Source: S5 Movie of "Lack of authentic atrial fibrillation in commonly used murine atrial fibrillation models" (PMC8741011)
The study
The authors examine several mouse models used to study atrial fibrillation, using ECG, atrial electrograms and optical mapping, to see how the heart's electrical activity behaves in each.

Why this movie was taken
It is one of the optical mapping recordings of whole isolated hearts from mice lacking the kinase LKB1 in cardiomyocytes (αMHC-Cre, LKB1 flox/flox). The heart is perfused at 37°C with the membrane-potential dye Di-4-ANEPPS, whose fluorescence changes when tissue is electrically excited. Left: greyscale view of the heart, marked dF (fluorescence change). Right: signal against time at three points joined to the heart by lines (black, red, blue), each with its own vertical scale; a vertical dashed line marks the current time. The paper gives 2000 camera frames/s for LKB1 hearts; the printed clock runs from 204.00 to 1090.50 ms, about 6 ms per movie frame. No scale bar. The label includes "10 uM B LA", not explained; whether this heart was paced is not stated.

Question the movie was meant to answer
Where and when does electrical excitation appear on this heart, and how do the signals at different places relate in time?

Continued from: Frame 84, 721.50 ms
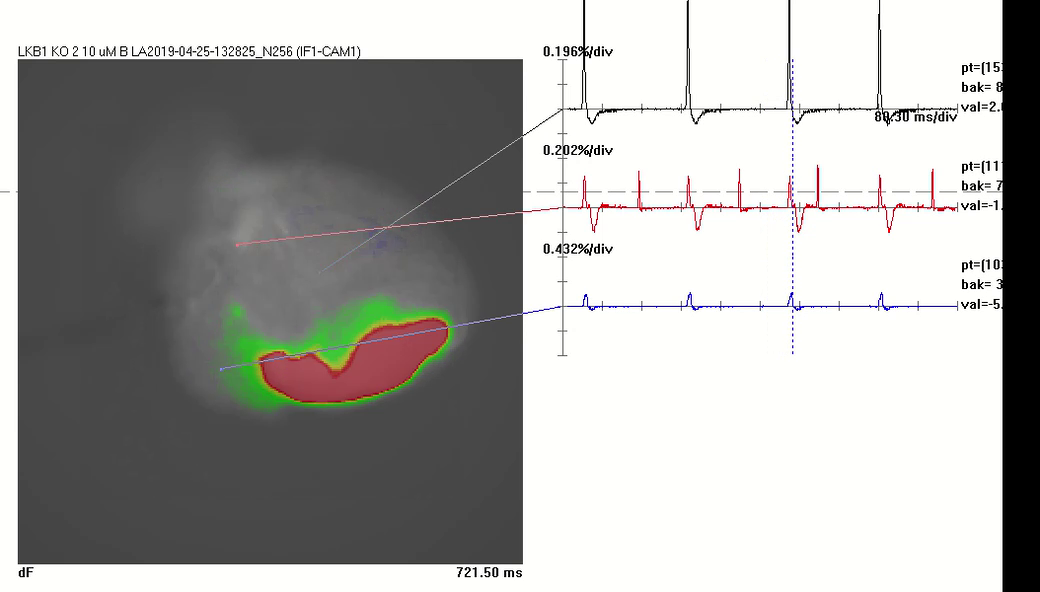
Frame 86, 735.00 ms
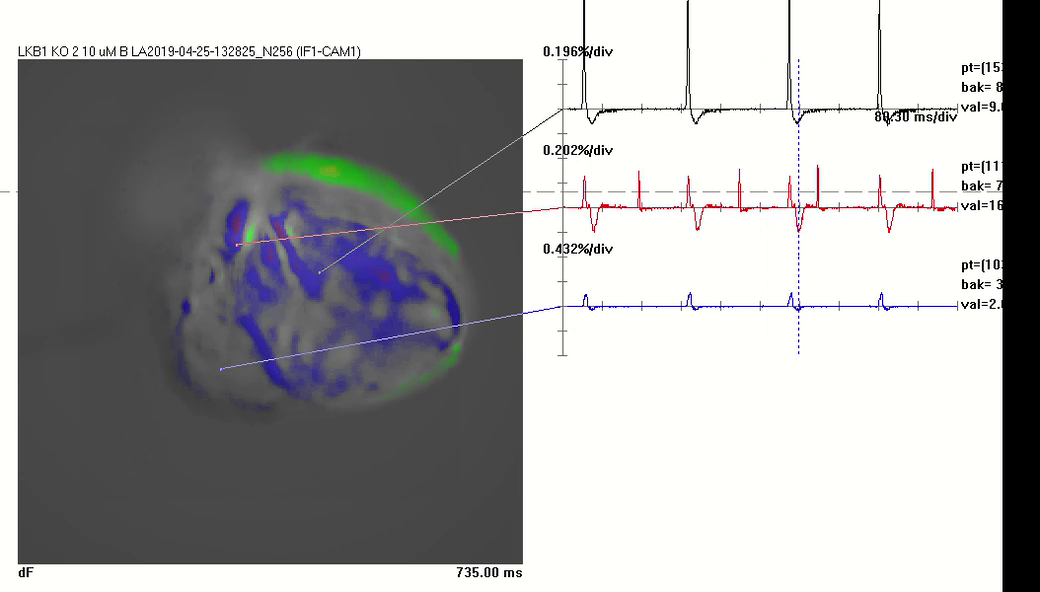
The ventricles pass from excitation to early recovery, and contraction then probably overlaps it. By 729 ms the late-firing side has stopped, and a smooth opposite-sign signal covers early- and late-fired muscle alike, as expected if transient outward potassium current starts repolarisation. By 735 ms folds and edges break it up, the excitation-like rim along the early-firing side has lengthened, and the red trace is at its dip with opposite signs side by side, so the wall is probably shortening.

The smooth signal stops at the curved boundary near the blue site, which supports a groove there and scattered ventricular light at that site.

The compact opposite-sign oval beyond the red site returns at 729 ms and is gone by 735 ms. It has followed each ventricular beat so far by about 10–20 ms, so ventricular pulling on the base, perhaps on an atrial appendage, is likelier than atrial recovery; unseen retrograde activation remains possible. The red trace has no separate spike then, so this is not evidence of fibrillation. The early red-site spike follows about 40 ms from now.

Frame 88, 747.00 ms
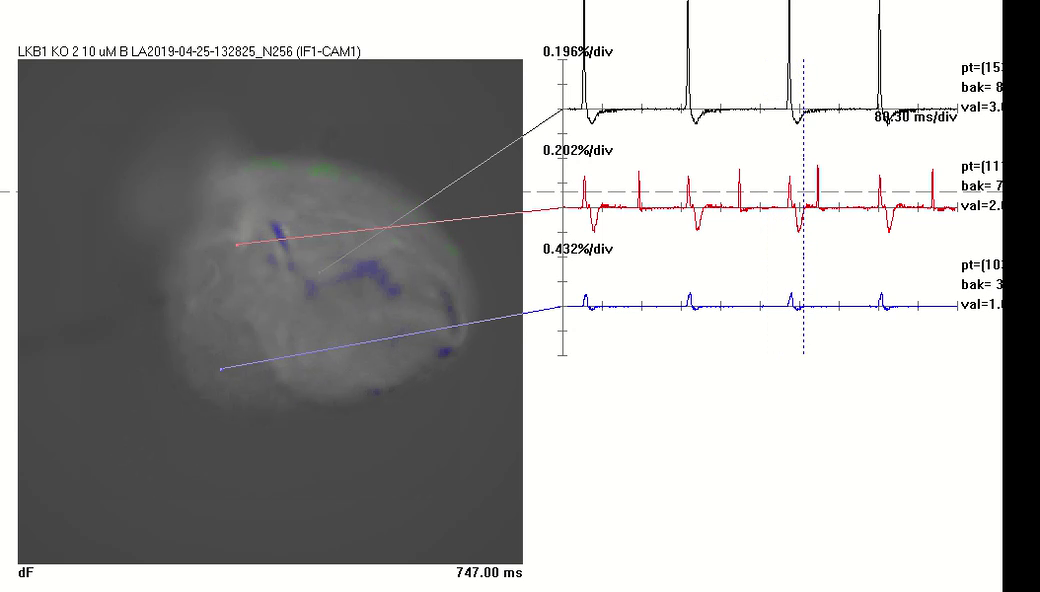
The ventricles leave the fast phase of recovery about 37 ms after the third beat began, on nearly the same schedule as after the first two. The smooth opposite-sign signal clears first: by 741 ms it has retreated to folds, the groove near the blue site and the apex, while the excitation-like rim along the outline remains broad. By 747 ms the rim is almost gone, with remnants at a basal fold, just apical to the black site and at the apex. The signal fading before the rim supports early repolarisation giving way to lingering contraction, which then slows.

The opposite-sign fold beside the red site also vanishes by 747 ms as that trace nears baseline, strengthening motion as the cause of its dip.

No ectopic or re-entrant wave appears. The early red-site spike is about 30 ms away, roughly 65 ms after this beat began versus about 120 ms in earlier cycles. If it is atrial, the AV node may still be partly refractory, which could explain the longer delay to the next beat.

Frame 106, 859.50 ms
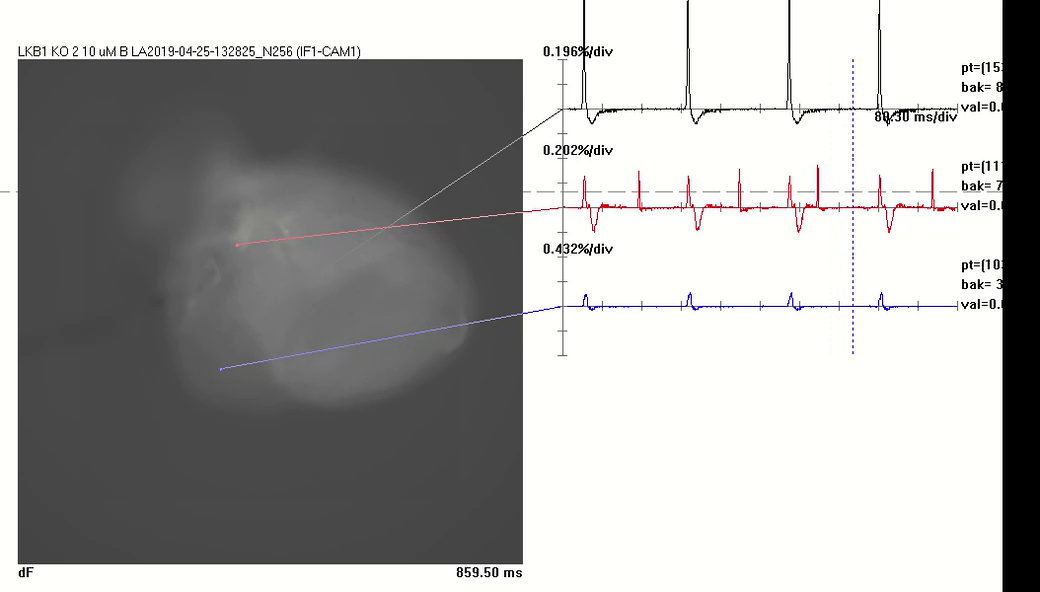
The focus at the base fires early while the ventricles relax, and the ventricles then rest without answering for at least 80 ms. At 778.5 ms a strong, elongated patch stretches from the earlier starting spot through the red site to the tissue beyond it, the same short path as before, now about 4% of the visible heart. It is silent by 784.5 ms, leaving faint opposite-sign patches beside the red site that probably mark its early repolarisation and are gone by 804 ms. Black and blue stay flat, so even this larger discharge stays local.

The red spike comes at about 779 ms, only some 178 ms after the previous one instead of about 227 ms, and 65 ms after the ventricular beat instead of about 120 ms. The band along the ventricular outline at 766.5 and 784.5 ms repeats the relaxation pattern of earlier beats.

The shift argues against backward conduction with a fixed delay. A premature impulse meeting a partly recovered AV node could explain why the next beat lies about 139 ms after the spike, versus 110 ms before. A focus that simply runs independently of the ventricles would do so too: in a recording labelled as this heart about four minutes earlier, a similar focus fires three times, irregularly, within one ventricular cycle of about 375 ms. This is one early event, not fibrillation.

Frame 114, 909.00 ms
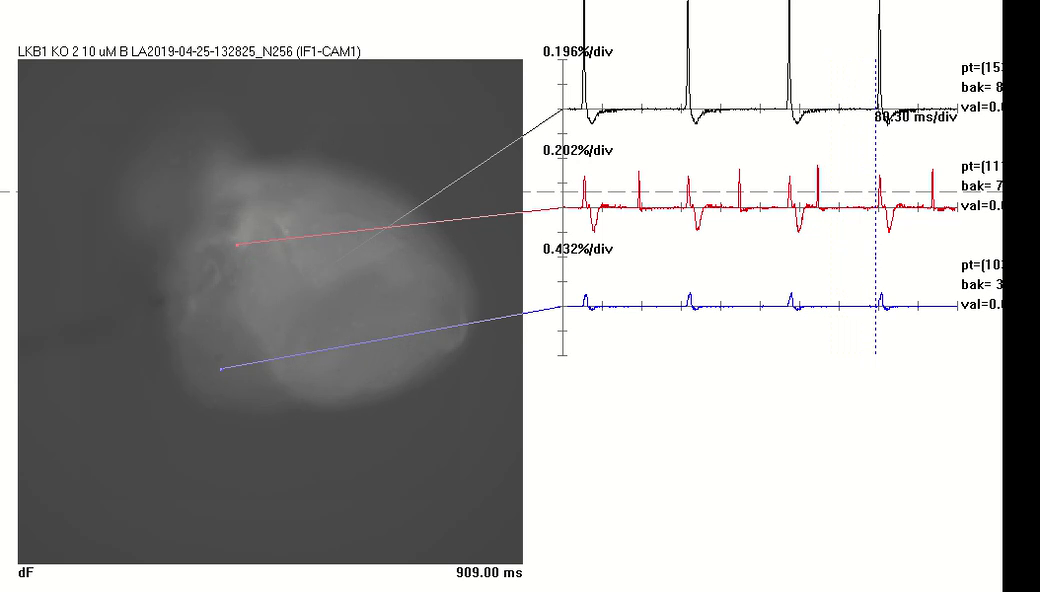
The ventricles keep resting, and by 909 ms they are within about 10 ms of their fourth beat. No region responds between 859.5 and 909 ms, and all three sites stay at baseline, so the impulse behind this beat, if it came from the atria, is still hidden in deep conduction tissue about 130 ms after the early spike.

The timing bears on how the chambers are linked. The early spike came about 50 ms ahead of rhythm, yet the traces place the next beat only about 20–25 ms early. Partial advance is what an AV node still recovering would give, since it conducts a premature impulse more slowly. But the ventricular cycle had already shortened from 235 to 228 ms, so an independent ventricular pacemaker with a drifting rate could also give one shorter cycle.

The next red-site spike follows the early one after about 258 ms, slightly longer than usual but not fully compensating. This fits a premature impulse that reset a pacemaker, or a local pacemaker that is simply irregular; a single pause cannot tell.

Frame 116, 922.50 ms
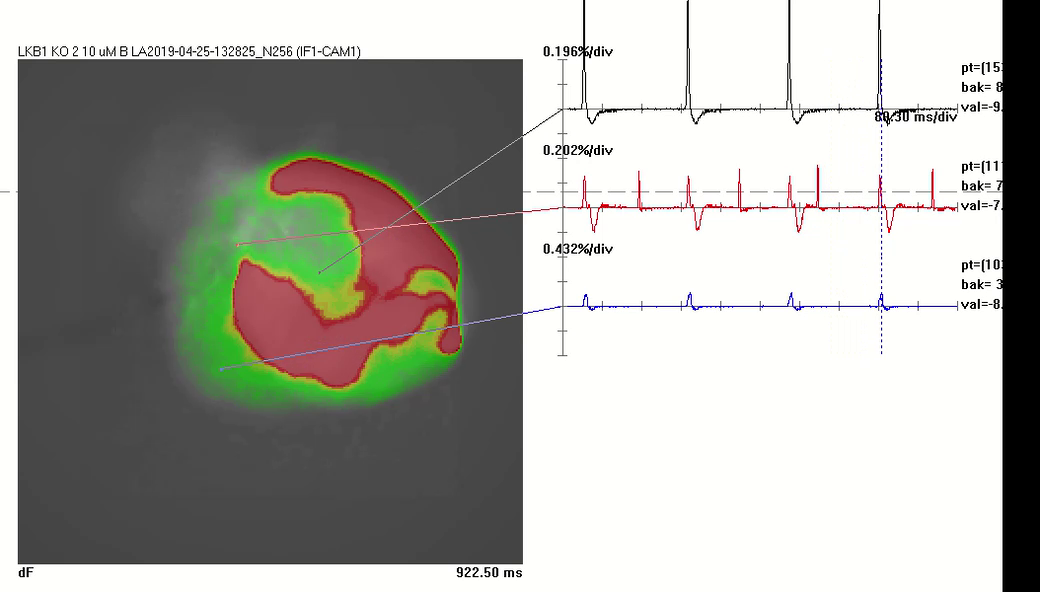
The ventricles fire their fourth beat, and it leaves from the same place as the first. Excitation is confined at 916.5 ms to an oval between the red and black sites, and by 922.5 ms it forms a broad crescent around that spot, reaching the apical and blue-site sides while the oval has weakened. The impulse therefore spreads outward in several directions from one exit. The strong response leaves a gap toward the base, probably where ventricular muscle ends. The blue site lies outside the strong front, in weaker signal that scattered light could supply.

This beat comes about 205 ms after the third, instead of about 228–235 ms, yet its route is unchanged. That fits an early atrial impulse, slowed in the AV node, entering through the usual bundle branch or Purkinje breakthrough. It argues against a new ectopic site and fixed-rate ventricular pacing, but a ventricular or subsidiary pacemaker of variable rate with this exit fits equally well.

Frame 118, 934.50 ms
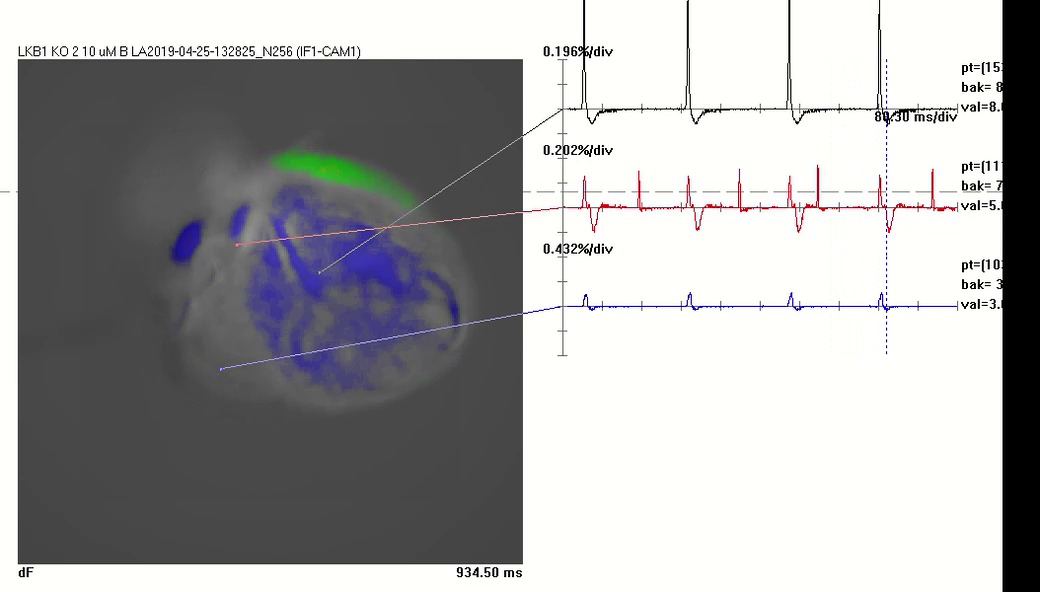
The ventricles finish firing and start recovering on their usual schedule, even though this beat came early. At 928.5 ms only a small spot near the apex, on the blue-site side, still responds, about 12 ms after excitation was confined to its starting oval. The first beat ended in much the same area after the same delay. The sodium channels had therefore probably recovered fully, leaving ventricular conduction unslowed; any delay in answering the early impulse lies upstream.

A smooth opposite-sign signal, probably early repolarisation, already covers much of the ventricles. By 934.5 ms it sharpens along folds and an excitation-like rim appears on the early-firing side, as expected once contraction joins in.

The basal oval beyond the red site returns about 15 ms after the beat's peak, as in every earlier beat. It follows the ventricular beat rather than the preceding red-site spike (about 127 ms after that spike in the third beat, 155 ms now). Ventricular pulling on an atrial appendage is thus likelier than delayed atrial recovery, though unseen retrograde activation remains possible.

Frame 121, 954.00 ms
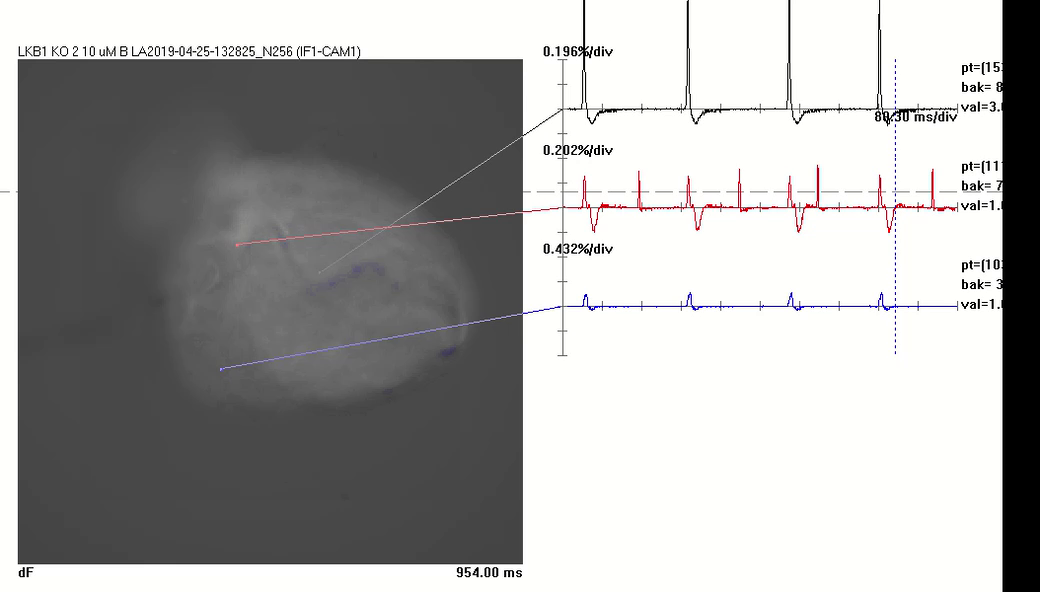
The ventricles finish the fast phase of recovery about 40 ms after the fourth beat began, on nearly the same timetable as before, although the preceding cycle was shorter. By 940.5 ms the smooth opposite-sign signal gathers into folds, the groove near the blue site and the apex. The excitation-like rim lengthens toward the apex as the red trace nears its deepest dip. The folds and rim outlast the diffuse signal at 946.5 ms, then almost everything fades by 954 ms, as expected if contraction outlasts early repolarisation and then slows.

A cycle of about 205 ms therefore leaves these phases unaltered, probably because mouse action potentials are short and the muscle had recovered, though late repolarisation is not resolved here.

No re-entry or extra beat follows. The next red-site spike is about 80 ms away, restoring the roughly 120 ms interval after a ventricular beat seen in the first two cycles. A reset pacemaker would do this; so would backward conduction interrupted by one premature beat, or chance between two independent rhythms.

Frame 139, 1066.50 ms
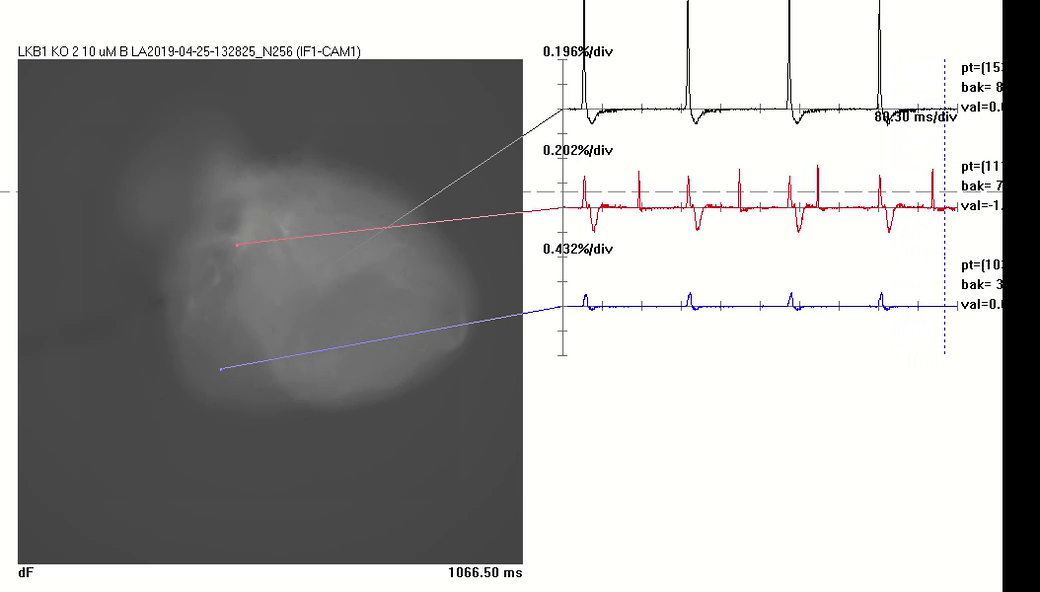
The ventricles relax and rest after their fourth beat, and the focus at the base fires a last time. The relaxation band returns along the ventricular edge at 972 ms, fades by 991.5 ms and is gone by 1009.5 ms. Near the apex, a tiny spot has reversed to the excitation-like sign by 972 ms while the black and blue traces stay near baseline. A reversal this local and late fits a moving edge, not a new beat.

At 1035 ms a small patch responds at the spot where the earlier discharges began. The red trace spikes at about 1038 ms as the impulse passes, and at 1041 ms only faint specks remain just beyond the red site before it dies. This repeats the short path of the second discharge, so its origin and direction are stable. It is without the deep dip of a shared beat and follows the early spike by about 258 ms. One brief, confined discharge per ventricular cycle argues against fibrillation at this site.

By 1066.5 ms, about 28 ms later, the ventricles have not answered. With the earlier 110 ms delay, a response would fall near 1150 ms, after the recording ends. Slow AV conduction therefore stays unproven against an independent focus.

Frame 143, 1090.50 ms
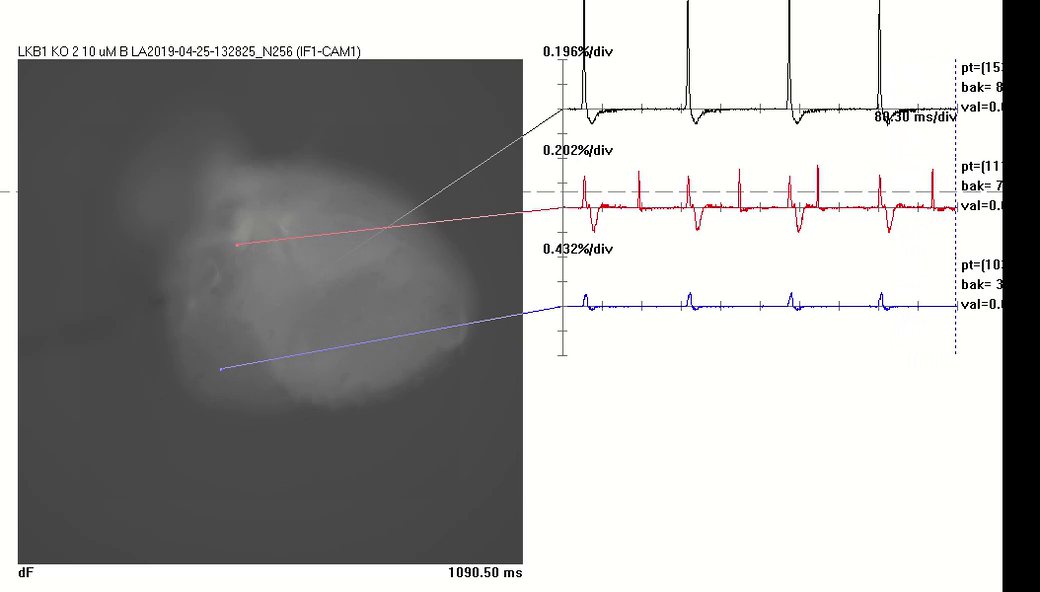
The heart ends the recording at rest: no region of the ventricles responds and all three sites stay at baseline, about 174 ms after the fourth beat began. The focus at the red site fired about 52 ms ago, and the ventricles have not answered. This study's control heart takes about 58 ms from atrial to ventricular peak, so this silence alone does not show a delay. The recording stops before the expected response, so slow conduction, dissociation and backward conduction stay open.

Across the movie, four ventricular beats spread from a similar region in roughly 12–20 ms. Between them a small focus near the red site fires once per cycle, one time early, starting each time from about the same spot, travelling a short way and dying out. No broad atrial wave, re-entry or fibrillation is visible, although weak atrial activity could be missed.

One caution on the motion readings: "B" in the label may mean blebbistatin, which blocks myosin. If so, contraction would be reduced but perhaps not abolished; the control heart, labelled as uncoupled, shows similar edge rims after its beat.

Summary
In a mouse heart, the sinus node excites the atria, the AV node delays the impulse, and the conduction system fires the ventricles. Here, the ventricles of an LKB1-deficient heart beat four times, starting near 247, 482, 710 and 916 ms, with rest between beats. Each time, excitation begins on the same side, around or between the red and black sites, and spreads over the visible ventricles in roughly 12–20 ms, probably through sodium-current upstrokes and gap junctions. An opposite-sign phase follows for about 25 ms, probably early repolarisation mixed with wall movement. Between beats a small focus at the base fires alone, reaching the red site near 375, 602, 779 and 1038 ms. It starts from about the same spot, moves a short way past the red site and dies within about 12 ms, covering no more than about 4% of the visible heart. It is probably atrial tissue whose impulse fails to spread. No broad atrial wave, re-entry or fibrillation is visible.

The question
The movie largely answers where and when. Ventricular excitation shows a starting patch at 247.5 and 916.5 ms, outward spread at 253.5 and 922.5 ms, and late activity near the apex at 259.5 and 928.5 ms. Beats two and three repeat the crossing (484.5–490.5 and 715.5–721.5 ms). The focus is seen at 372, 597–603, 778.5 and 1035–1041 ms. In time, red follows black by 1–2 ms and blue by about 5 ms in each shared beat. Blue stays flat when the focus fires, so its small signal may be scattered ventricular light over a silent atrial lobe. Whether the focus drives the ventricles is unproven: it precedes the next beat by 111, 112 and 139 ms, and no beat follows the last discharge before recording ends. In a recording labelled as this heart four minutes earlier, a similar focus fires three times, irregularly, within one ventricular cycle of about 375 ms, and its authors call the excitations independent. That makes dissociation at least as likely here as slow AV conduction.

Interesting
1. The focal impulse starts from about the same spot four times and never invades the surrounding atrium, whereas a broad atrial wave precedes the beat in this study's control heart. Low sodium-channel or connexin expression, or fibrosis, could leave the atrium unable to relay it. Sure of the confinement on this face, less of the cause. Test with higher-resolution atrial mapping, local pacing thresholds, and staining for Nav1.5, connexins and collagen.

2. The spike-to-beat interval, 110–140 ms, is roughly twice the control's 58 ms and lengthens after the early spike. This could be impaired AV or His conduction, or two rhythms that happen to run at similar rates for four cycles. Moderately sure of the pattern, unsure of the link. Test with longer recordings, His-bundle electrograms and timed atrial extrastimuli.

3. Ventricular activation leaves repeatedly from one side, even on the early beat. This could reflect conduction down mainly one bundle branch, a local Purkinje breakthrough, an escape focus or pacing. Sure of the repetition, unsure of the source. Test with panoramic mapping, simultaneous ECG and a Purkinje reporter, after checking pacing records.

